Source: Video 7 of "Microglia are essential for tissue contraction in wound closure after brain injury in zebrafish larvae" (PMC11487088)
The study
The authors stab the optic tectum (upper midbrain) of living zebrafish larvae at 4 days post-fertilisation with a fine insect pin, then film the injured brain over the following hours to learn how the wound closes and what microglia, the brain's resident immune cells, do there.

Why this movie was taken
It is one of a set of fast, high-magnification recordings of microglia and their surroundings in injured, anaesthetised larvae; the text says this imaging started at about 6 h after injury. The fish is Tg(her4.3:GFP-F); Tg(mpeg1:mCherry), with no drug or mutation mentioned. Green is membrane-tethered GFP in astrocytic processes (fine branches of radial glia); red is mCherry in microglia. Neurons are not labelled. Single panel, two colours merged, confocal, 10 frames about 25 s apart; the printed clock runs from 00:00 to 03:48, read as min:s. Scale bar 10 µm. The paper does not identify the dark rounded spaces outlined in green.

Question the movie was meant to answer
What, if anything, happens to the astrocytic processes near a microglial cell over a few minutes, and how does the microglial cell behave?

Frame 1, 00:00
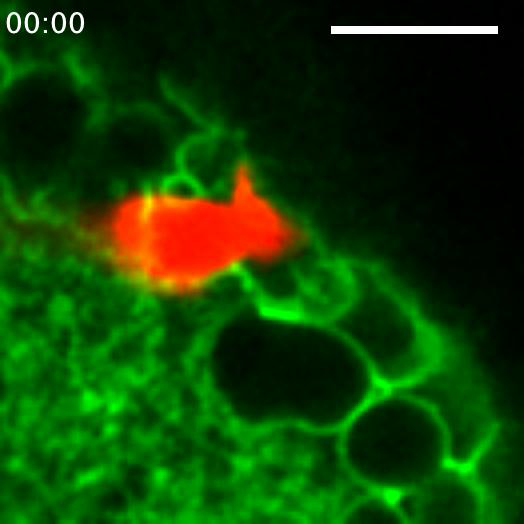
A microglial cell is in contact with the glial framework at the edge of the injured tectum. Radial glia, the zebrafish counterpart of astrocytes, normally send branching processes through the neuropil and around neighbouring cells, while microglia survey the tissue, engulf debris and gather at damage. The movie probes whether a microglial cell mechanically or phagocytically alters these processes over minutes, roughly 6 h after the stab, when the wound may still be closing.

At this moment the in-focus body of the mpeg1:mCherry microglial cell is about 11 µm long, with one short pointed protrusion. Dim, blurred mCherry runs on behind it to the edge of view, so part of a longer cell, or a neighbour, probably lies out of focus. An unbranched shape does not by itself mean activation: older uninjured larvae also have mostly amoeboid tectal microglia (PMC8501082). The cell lies where a dense meshwork of GFP-labelled processes, probably neuropil, meets a looser border of rounded spaces wrapped by glial membrane. Those 5–8 µm spaces could be unlabelled neuronal cell bodies, swollen cells or fluid-filled gaps. The unlabelled region beyond is probably the outside of the brain, though a wound cavity is possible.

The astrocytic membrane meets the microglial cell at several points. Most notably, a strand about 3 µm long links its underside to a bright, thickened stretch of membrane bordering the largest space, perhaps a folded or bundled process. Signal overlap at the cell's other end could mean contact, engulfed membrane or processes lying above or below. One frame cannot show whether the strand is attached or under tension.

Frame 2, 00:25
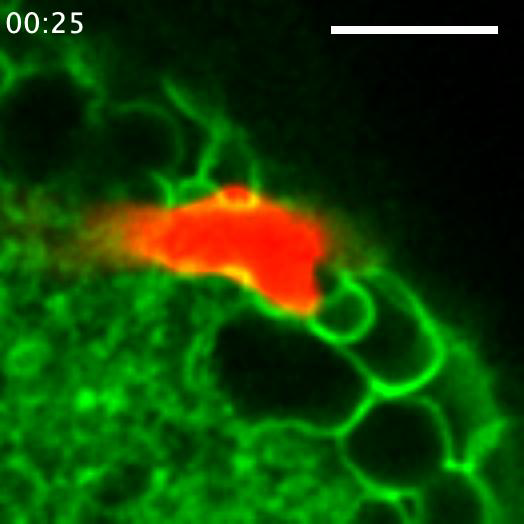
The microglial cell is actively changing shape and pushing into the glial border. In 25 s it has replaced its pointed protrusion with a low, rounded knob and sent a blunt lobe about 3-4 µm along the upper wall of the largest space, filling the gap where the free strand ran. Such speed probably reflects actin-driven protrusion at one site and retraction at another.

The lobe now lies flush against the thickened astrocytic membrane, and its front is notched beside a small glial-lined ring about 3.5 µm across, which suggests that it is probing or beginning to grip the ring. Nothing has visibly been engulfed. The strand may have been covered, displaced or drawn in.

Astrocytic membrane near the cell's other face has also rearranged: the loops there now look like straighter strands reaching the cell, and GFP signal cups the base of the knob. Pulling could straighten them, but fine detail in the distant neuropil changed too, so a small focus shift may contribute. The spaces farther along the border largely kept their shape.

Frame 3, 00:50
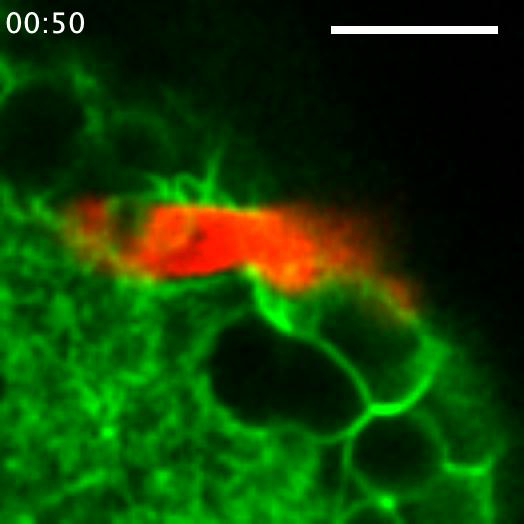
The microglial cell is spreading along the glial border and the border appears to give way beneath it. A thin, dim mCherry sheet now runs about 6 µm beyond its body, over the outer wall of the neighbouring glial-lined space. The junction where that space meets its neighbours has shifted about 1 µm inward, the neighbouring round space rather less, and the neuropil hardly at all. Pressure from the advancing cell could do this, although tilted walls cut at a new depth could look similar. Behind, the blurred mCherry that reached the edge of view has largely faded, consistent with the rear being drawn in.

The knob has flattened, and the blunt lobe has lifted about 1-1.5 µm off the wall of the largest space. A bright wedge of astrocytic membrane bridges the gap, still meeting the cell's underside, so the earlier strand was probably covered rather than drawn in. Adhesion could be stretching this membrane, but tension is not shown.

The small glial ring beside the lobe is no longer distinct; it may have opened, collapsed, been engulfed or left the focal plane. A separate rounded, GFP-outlined body about 3 µm across now overlaps the cell's rear. mCherry stays bright across it, so it probably lies above or below the cell, though internalised membrane is possible.

Neuropil texture also changed, so a shift in depth probably exaggerates this remodelling.

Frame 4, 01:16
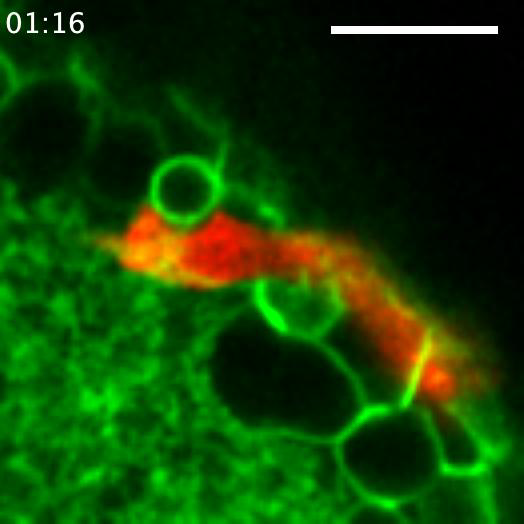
The microglial cell is redistributing itself along the border. Its rear has drawn in about 3 µm, while its extension now reaches roughly 15 µm from the body and carries stronger mCherry signal. This supports real spreading at 00:50, not just a depth shift. Near its tip the extension crosses a glial wall, so it probably passes over or under that partition; piercing is not shown. The wall junction below it remains displaced inward.

On the cell's outer face, astrocytic loops have given way to a smooth, closed ring about 4 µm across, seated in a matching hollow between two microglial shoulders. It lies about 2 µm from where the rounded body overlapped the cell at 00:50, so it may be that body now cut through its middle and shifted outward, or a loop that has rounded up. It could be a membrane vesicle, a swollen glial bleb or a wrapped small cell. The hollow resembles a phagocytic cup, but the ring lies outside and joined to glial strands, so neither engulfment nor release is shown.

The blunt lobe has withdrawn, exposing a 5 µm glial-lined pocket that may include the small ring lost earlier. Refocusing could have revealed either structure, since other walls also sharpened.

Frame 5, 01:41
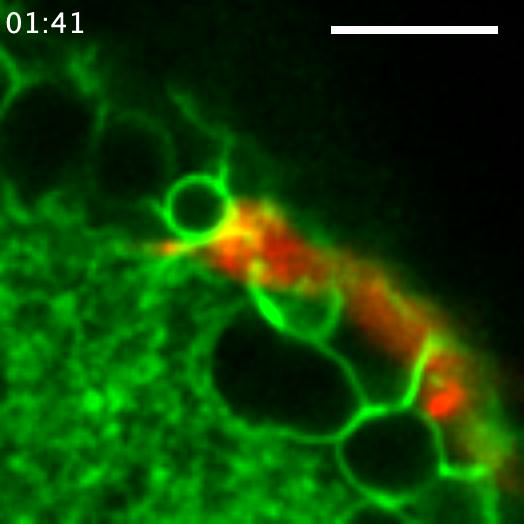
The microglial cell is now migrating along the glial border, and it appears to tow astrocytic membrane behind it. Its rear has pulled in about 5 µm in 25 s, leaving a thin mCherry-positive remnant like a retraction fibre, while its front has advanced several micrometres past the partition. That wall remains intact, so the cell is probably sliding over or under it. Dimmer mCherry in the body fits cytoplasm moving forward, or part of the cell leaving focus.

The membrane ring has shifted about 1.3 µm in the direction of travel, while the walls of the large spaces barely moved, so drift alone cannot explain it. GFP signal now tapers from the ring into the cell's rear, and the pocket's thickened wall also runs up into its underside. Both suggest adhesive tethers under pull, though overlap in depth could mimic them. One shoulder of the hollow has withdrawn, leaving the ring outside at the trailing edge, which weakens the phagocytic-cup reading.

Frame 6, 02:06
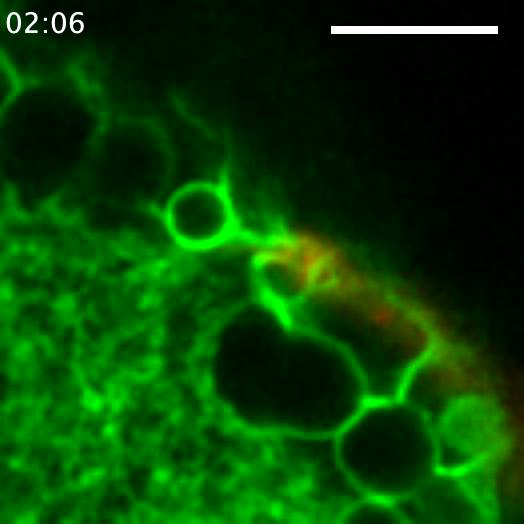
The microglial cell is leaving this part of the border, and astrocytic membrane trails from its rear. The rear has advanced about another 5 µm. The bright remnant beside the ring has gone, but a very faint mCherry thread still runs back from the rear toward the ring, so the cell is probably still detaching there. mCherry has dimmed throughout, including the bright spot near the front, while nearby glial walls stay sharp. The cell has probably moved mostly out of the optical plane, or partly beyond the view.

The ring has moved only about 0.4 µm, so towing now looks less apt than a stretching tether: a GFP-positive strand about 3 µm long spans the newly opened gap to the cell's rear, and the faint mCherry thread lies along it. The thickened pocket wall also bends toward that rear, and the pocket has narrowed. Adhesion could draw out both membranes, although the retreating cell may simply have uncovered them. Small GFP loops overlapping the rear could be folded, overlying or ingested membrane.

A rounded, GFP-filled patch about 4 µm across has appeared where the front had been, perhaps a glial bleb or a curved membrane cut tangentially.

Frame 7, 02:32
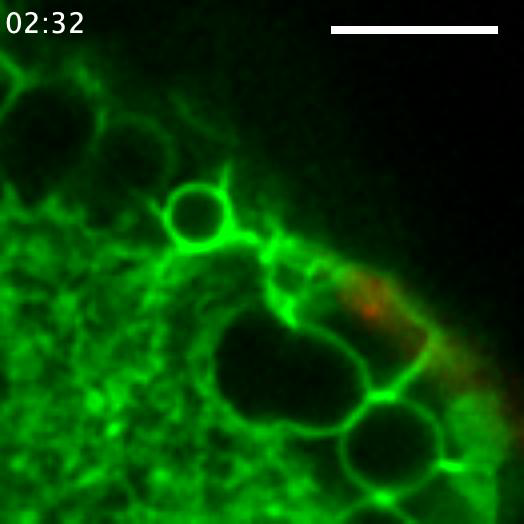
The microglial cell keeps withdrawing along the border, but the astrocytic membrane it touched stays behind. The cell's rear has advanced another 5-6 µm, and the remaining mCherry signal lies mostly between the pocket and the intact partition, inside a thin outer glial wall. The cell may therefore be squeezing beneath that wall rather than gliding over it, although overlap in depth could look the same.

The small GFP loops that overlapped its rear are still in place, now free of mCherry, which makes ingestion the less likely reading. The strand from the ring and the thickened pocket wall now converge on a bright glial node, with a faint break or dip beside it. That arrangement persists without the microglial rear on top, so continued contact there is not needed to hold it; the cell may have drawn these membranes together, or merely uncovered existing contacts.

The ring has barely moved and keeps its size. Farther along, the rounded GFP patch persists with a softer edge, which does not settle whether it is a bleb or a membrane cut tangentially.

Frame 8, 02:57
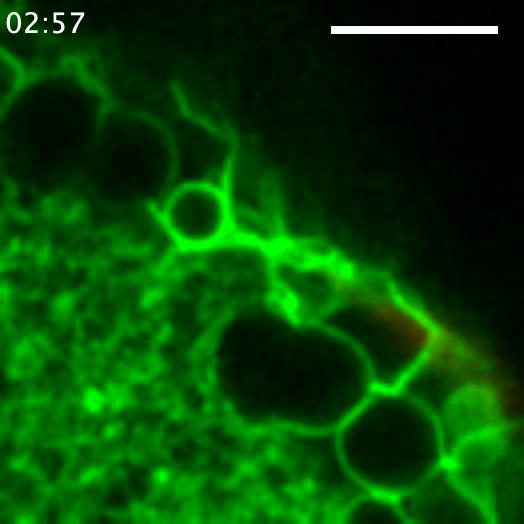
The microglial cell has nearly cleared this stretch of border, and the astrocytic membranes it leaves behind form a more continuous outer boundary. Its rear has moved roughly another 3-4 µm and its bright spot is gone; the dim mCherry left sits on the inner side of a now sharper glial wall and continues past the intact partition, which favours passage beneath that wall. The wall junction that had shifted inward as the cell spread has drifted back almost to its first position, as a border indented by the cell and then relieved would do, although a slow change in depth remains possible.

Behind the cell, the break beside the glial node is no longer visible. The ring's strand runs into a thickened membrane band about 5 µm long, where the small loops had been; folds may be packing together there now that the cell has left. A kinked process beyond the ring again reads as continuous with the ring's spur, as it did at 01:41, so its brief fading probably reflects depth. Refocusing could likewise have revealed existing continuity at the node; fusion or sealing is not shown.

The rounded GFP patch is crisper again, beside a newly distinct wall; a bleb or a tangentially cut dome both remain possible.

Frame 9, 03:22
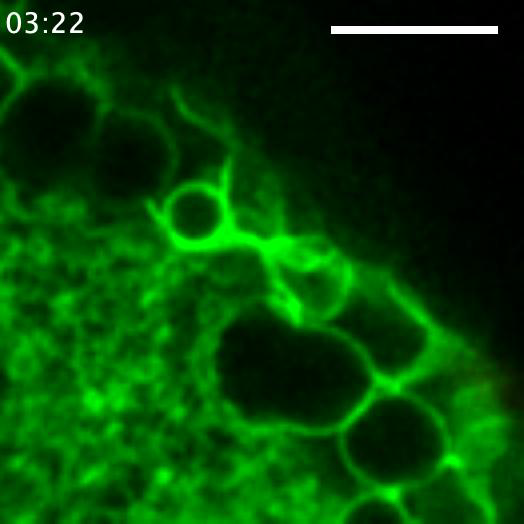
The microglial cell has now essentially left this stretch of border. mCherry has gone from the space it was crossing and survives only as a faint trace beyond the partition. That space stays open and glial-lined, and the wall junction holds the position it had before the cell spread over it, so the cell's passage has left no obvious lasting breach or indentation in this plane.

The astrocytic membranes keep rearranging behind it. The pocket has become a glial-walled compartment about 4.5 µm across, its wall now clear on the side the cell vacated. Slack membrane may be rounding up once released, or the cell may have been hiding this wall. The band above it shows a looped fold, so its membranes are gathered rather than merged into one sheet.

The membrane ring and its thick link to the node persist, so that connection does not need the microglial cell nearby. The partition has broadened into a diffuse wedge and the GFP patch has blurred; both probably reflect tilted membranes and a small depth shift rather than new growth.

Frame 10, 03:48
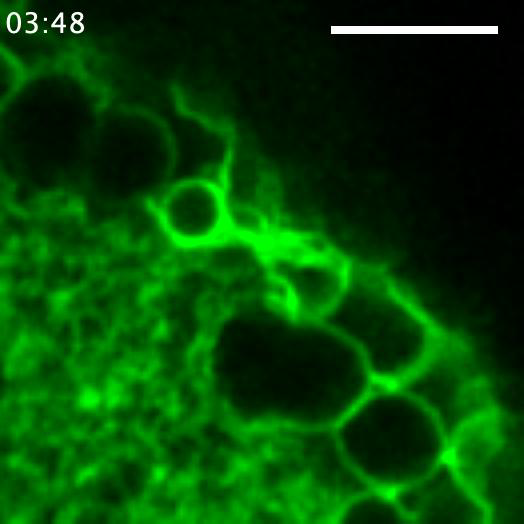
The astrocytic membranes are still remodelling after the microglial cell has gone: no mCherry remains in view, yet the band between the ring and the pocket has become slightly denser and more evenly filled with GFP. Membrane folds are probably packing together there, although a depth shift could stack them optically. The pocket's outer side has flattened under this band and its inner wall is hooked, so it is not simply relaxing into a sphere.

The ring keeps its diameter of about 3.7 µm, and the kinked strand from its spur to the outer process, traceable earlier, is still continuous. These connections therefore look stable rather than newly made.

Over the movie, loose loops at the contact site gave way to a compact, linked set of membranes that outlasted the cell's departure. GFP signal there roughly doubled from 01:41 to now while the neuropil stayed level, although part of that rise comes from the cell moving off the spot. This fits the microglial cell gathering astrocytic processes together through adhesion, but neither pulling force nor engulfment is demonstrated.

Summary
After the tectal stab, radial glial processes form a membrane meshwork through which microglia move. At 00:00 one microglial cell, its in-focus body compact and blurred mCherry trailing behind it, touched loose astrocytic loops and a short strand at the border between dense processes and glial-lined spaces. By 00:50 it had lost its pointed protrusion and spread along that border, probably by actin-driven protrusion at the front, while the wall junction beneath its path shifted about 1 µm inward. A closed astrocytic ring, about 4 µm across, stood out beside it at 01:16. From 01:16 to 02:32 its rear advanced rapidly. The ring first shifted about 1.4 µm the same way, and by 02:06 a GFP-positive strand spanned the gap between ring and departing cell. Between 02:32 and 02:57 strand, ring and pocket wall appeared linked at a bright glial node, and the displaced junction returned. By 03:48 no mCherry remained in view, yet the linked membranes persisted and had become denser, while the large spaces largely kept their shapes. Adhesion to the moving microglial cell could have gathered these processes, but small depth shifts probably exaggerate some of the rearrangement.

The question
The movie answers this partly. Astrocytic processes at the contact site changed from loose loops and a strand (00:00, 00:50) to a ring, strand and thickened band (02:06, 02:57, 03:48), while walls farther away changed less. The microglial cell changed shape, spread, migrated along the border and left within four minutes. Frames 01:41 and 02:06 best support pulling: the ring moved along the cell's path while neuropil and large spaces moved 0.1 µm or so by 01:41, and membrane tapers toward the retreating rear. However, the ring then stayed put, and the single plane cannot separate pulling from uncovering or refocusing. Engulfment is not shown: the ring stayed outside from 01:16, and the small loops remained after the cell passed. Wound closure cannot be judged here.

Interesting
1. The cell's rear advanced roughly 12 µm between about 00:50 and 02:06, near 9-10 µm/min, against a mean of about 2 µm/min for macrophages on the injured larval heart (PMC7604347). This short burst could mean highly motile microglia or an infiltrating macrophage, since mpeg1 marks both. The displacement is clear, but true speed is uncertain because the cell may have changed depth. Fast volumetric imaging with a microglia-specific marker would test this.

2. The cell apparently passed beneath a glial wall and beyond a partition that remained intact (02:06–03:48), and the nearby wall junction moved inward as it spread and back as it left. Glial-lined spaces might serve as yielding migration routes. Moderate confidence; depth overlap and depth drift are the alternatives. Finely spaced z-stacks, with a neuronal or extracellular-space label, would show the path and what fills the spaces.

3. The astrocytic ring stayed closed, attached and constant in diameter (about 3.7 µm) after contact ended. It could be a bleb, a process section or membrane wrapping debris, and may be the rounded body that overlapped the cell's rear at 00:50. Its persistence is clear, its identity is not. Correlative electron microscopy, with death or calcium markers, could identify it; laser-cutting its strand and watching for recoil would test tension.

